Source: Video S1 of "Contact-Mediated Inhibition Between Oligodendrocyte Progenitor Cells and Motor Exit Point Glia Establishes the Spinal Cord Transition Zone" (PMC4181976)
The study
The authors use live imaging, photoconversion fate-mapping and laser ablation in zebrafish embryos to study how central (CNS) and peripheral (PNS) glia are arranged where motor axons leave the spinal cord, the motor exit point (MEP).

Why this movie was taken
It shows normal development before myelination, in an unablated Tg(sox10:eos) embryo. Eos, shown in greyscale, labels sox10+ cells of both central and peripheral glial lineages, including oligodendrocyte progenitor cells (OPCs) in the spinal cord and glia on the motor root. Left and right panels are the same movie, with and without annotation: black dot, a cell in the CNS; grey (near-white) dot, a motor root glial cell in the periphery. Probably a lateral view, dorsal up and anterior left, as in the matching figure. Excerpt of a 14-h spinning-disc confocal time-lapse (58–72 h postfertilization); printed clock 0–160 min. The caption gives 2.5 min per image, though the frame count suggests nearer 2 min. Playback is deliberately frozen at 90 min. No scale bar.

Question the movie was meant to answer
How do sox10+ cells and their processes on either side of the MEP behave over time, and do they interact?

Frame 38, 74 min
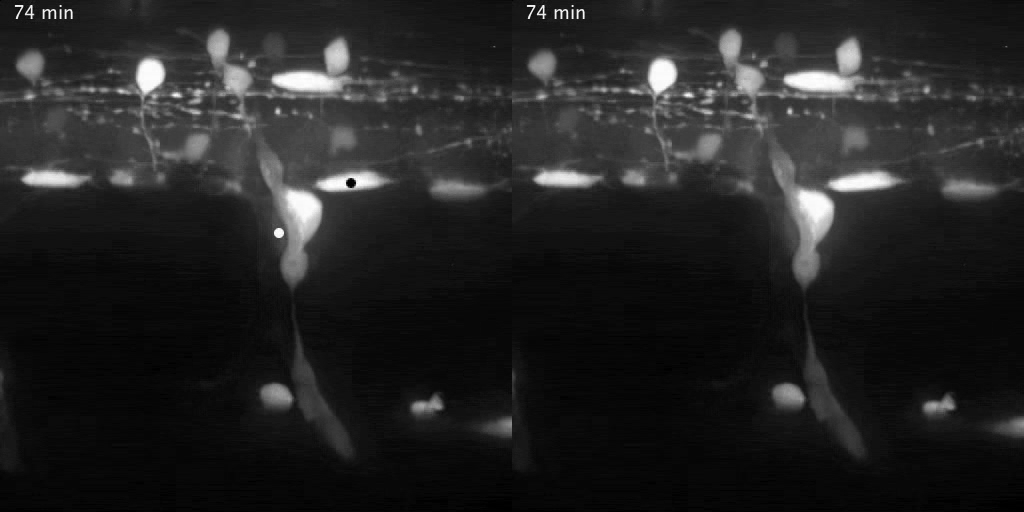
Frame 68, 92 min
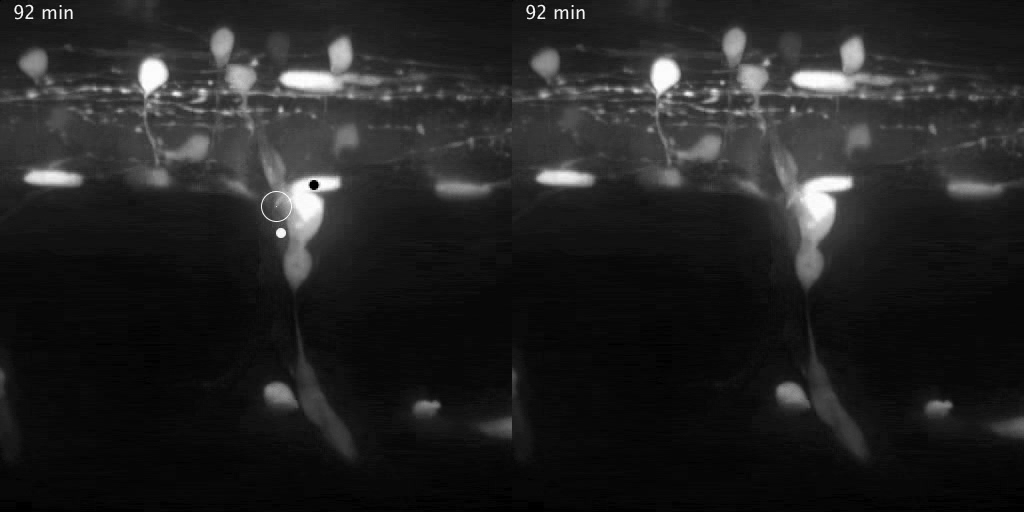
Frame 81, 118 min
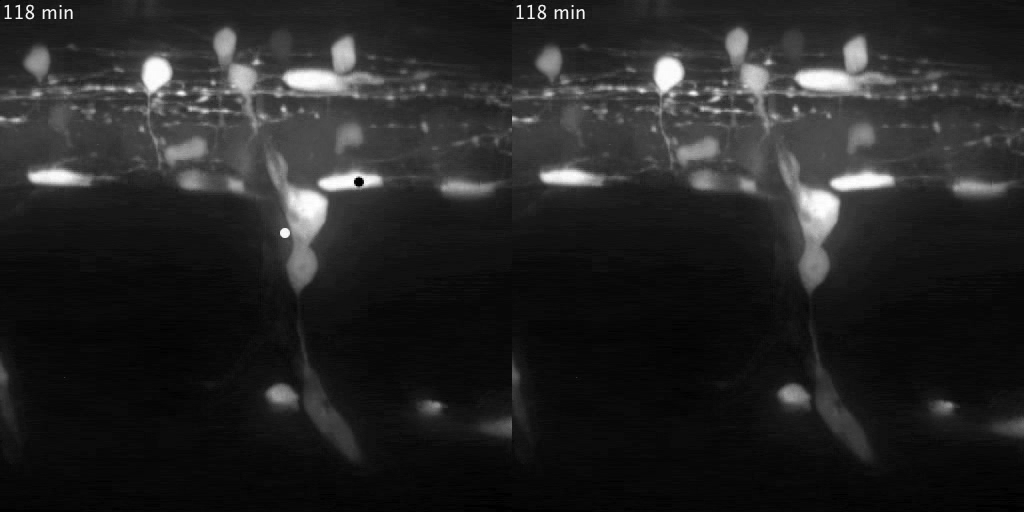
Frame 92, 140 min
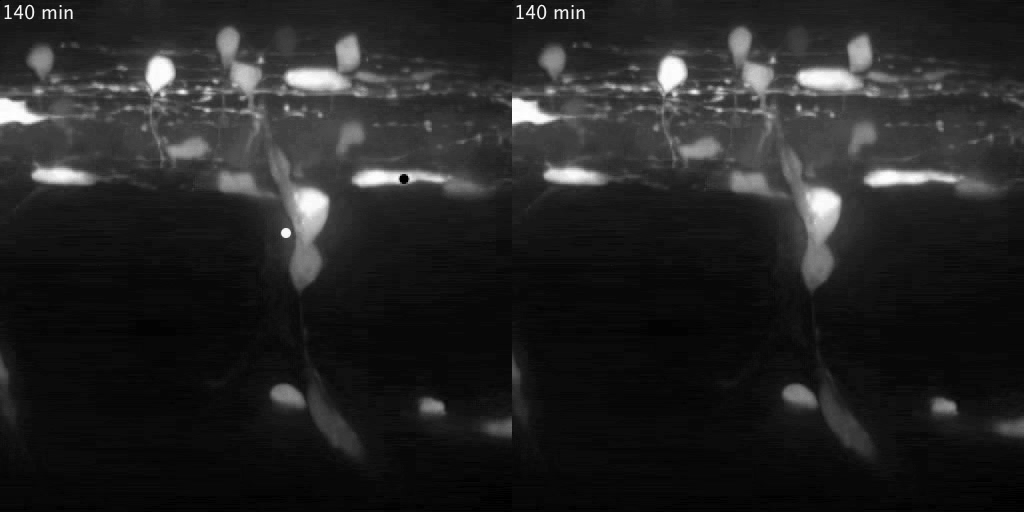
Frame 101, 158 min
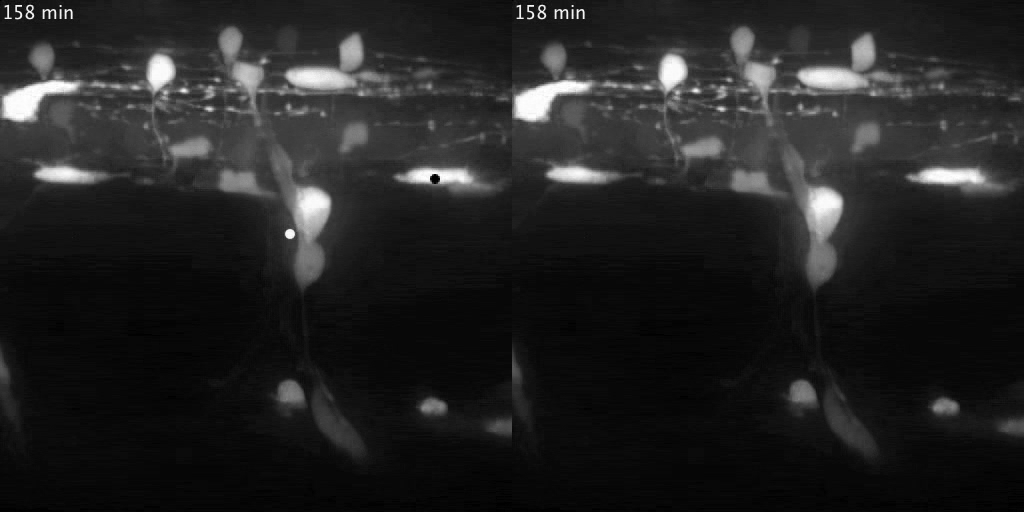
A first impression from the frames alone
The second departure of the CNS cell may follow a meeting with another CNS cell's process rather than with root glia. Seen: as the marked CNS cell comes back over the root (84-92 min), the dim process standing on the anterior side of the exit point reaches the same spot. The fine forked tip appears where the two lines converge. Within minutes the tip is gone and the marked cell moves away posteriorly, while the dimmer CNS cell brings its body forward and settles on the anterior side. Known: OPCs elsewhere retract from one another and become spaced. Inference: homotypic OPC-OPC repulsion at the exit point could explain the retreat as well as contact with the marked root glial cell does. It would also explain why the cells part in opposite directions along the cord edge. The two contacts occur at nearly the same place and time, so this movie cannot separate them.

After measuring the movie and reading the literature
Neighbouring glial cell also touches during the retreat
In one fish embryo, when a glial precursor dips a process out along a motor nerve and then backs away, a thin arm from a neighbouring spinal cord cell lies at the same spot in the flattened image, and the movie cannot say which contact, if either, made the cell leave.

Not tested, and not testable here: whether the two cells touch at the same depth, and whether the neighbour causes the retreat. What follows is 1 encounter of 1 marked cell in 1 embryo.

Oligodendrocyte progenitors (OPCs) are thought to be kept in the cord by glia on the motor root: a process slips out, touches root glia and is withdrawn. The first reader noticed a second central cell in the showcase example. That is correct.

After drift correction and removal of frozen frames, the marked cell approaches until 88-90 min and turns by 92. A dim arm has stood in front of the root since about 32 min. At 84 min its strand across the gap doubles in contrast, to about 20 grey levels against a baseline of 1, stays up to 98 and falls by 104. The forked tip peaks at 90-92 min. The strand outlasts it and shortens forward, so it most likely belongs to the anterior cell.

One part of the description is wrong. The cells do not part in opposite directions: the anterior body also moves backward, settling beside the root by 124 min.

Does the neighbour cause the retreat? The evidence is mixed and leans against. The marked cell departs three times. At the first (46-64 min) the strand is at baseline. At the second it is out. At the third (from about 134 min) it is out again, rising from 130 min, but over 50 px away, with no visible link. So 2 of 3 departures coincide with an extended arm, which favours the first reader; yet 1 of 3 needs none and another shows no meeting. The arm's second extension and fall happen with the marked cell far off, so its withdrawal at 98-104 is not evidence of repulsion by itself. The other departures lack a root sampling too, so plain patrolling rivals the authors' account.

The paper shows this event in Fig 1B, where the anterior process is visible but left out of the tracing. Fig S1 supports root contact; Figs 8 and 9 give the ablation evidence; Fig 10 draws only root glia inhibiting OPCs. The authors cite OPC-OPC repulsion as known within the CNS; the passages read do not consider a neighbour at the exit point.

Verdict: a real, undiscussed confound in one example of a known kind of behaviour. It does not establish homotypic repulsion, and does not upset the ablation-based conclusion. Scoring retreats with and without a neighbour in the original stacks would settle it.

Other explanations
1. HOMOTYPIC REPULSION BY THE NEIGHBOUR AS MAIN CAUSE (about 0.15).
For: strand out 84-98 min and turn 4-8 min later; arm also out before the 134 min departure; strand shortens after the turn.
Against: absent in 1 of 3 departures; over 50 px apart in another; arm extends and falls back without a meeting; neighbour's body advances.

2. REPULSION BY ROOT GLIA, the paper's account (about 0.4).
For: fork and turn coincide; Fig S1 orthogonal section; ablation figures.
Against: the marked cell overlaps the root cluster in projection well outside 84-94 min; two departures show no sampling at onset.

3. UNPROVOKED PATROLLING (about 0.35).
For: three posterior movements and one return in 160 min under differing contacts.
Against: one cell, so no distribution of turning times.

4. DIFFERENT DEPTHS, no true contact between the two cells. Compatible with 2 and 3; not excluded. For: the dip.

5. GLOW, DRIFT OR FROZEN FRAMES. Rejected; the strand also returns when the bright cell is far away.

6. STRAND BELONGS TO THE MARKED CELL. Unlikely: it outlasts the fork, shortens anteriorly and re-forms continuous with the anterior body at 136-158 min.

7. NEIGHBOUR FILLS SPACE THE MARKED CELL HAS LEFT (effect, not cause).
For: greatest extension after the marked cell's last departure starts.
Against: the first extension precedes the turn.

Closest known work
- PMC4181976 (source; opened, passages): nearest. Same event and movie; attributes the retreat to root glia; cites OPC-OPC repulsion elsewhere in the CNS. Left as new: only that a neighbour's arm is present at the exit point in this one example and was not discussed in the passages read.
- PMC8473979 (opened, passages): introduces OPC tiling by contact-mediated repulsion, citing Kirby 2006 and Hughes 2013. Not at the motor exit point.
- PMC6190867 and PMC10562931 (opened, passages): reviews repeating MEP glia repulsion of OPCs; no homotypic alternative in the passages read.
- PMC3807738 (Hughes 2013): tried, not in the open collection; title only, as cited in PMC8473979.
- PMC7886336, PMC12873578: not opened; search entries only.

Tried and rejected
- Artefacts: frozen frames 47-67 removed; brightness jump at frame 102 excluded; drift corrected; halo controls nearly flat.
- My earlier statement that both other departures lack the neighbour was too strong: at the last one the arm is out, though distant. Corrected.
- My earlier use of S6 as evidence against homotypic repulsion is withdrawn as weak: one ablated root, no root glia, 10 min frames.
- A cause for the first departure: the arm is not seen before about 30 min, when the marked cell is already drawing back. The lobe anterior to the root at 0-14 min withdraws toward the marked cell and is probably its own, but a second cell's process is not excluded.
- S3: a green strand reaches the root late and is still there in the last frames; ownership unclear, focus poor. S2: not scorable.
- Seven title/abstract searches gave no report of homotypic OPC repulsion at the motor exit point; weak evidence of absence.

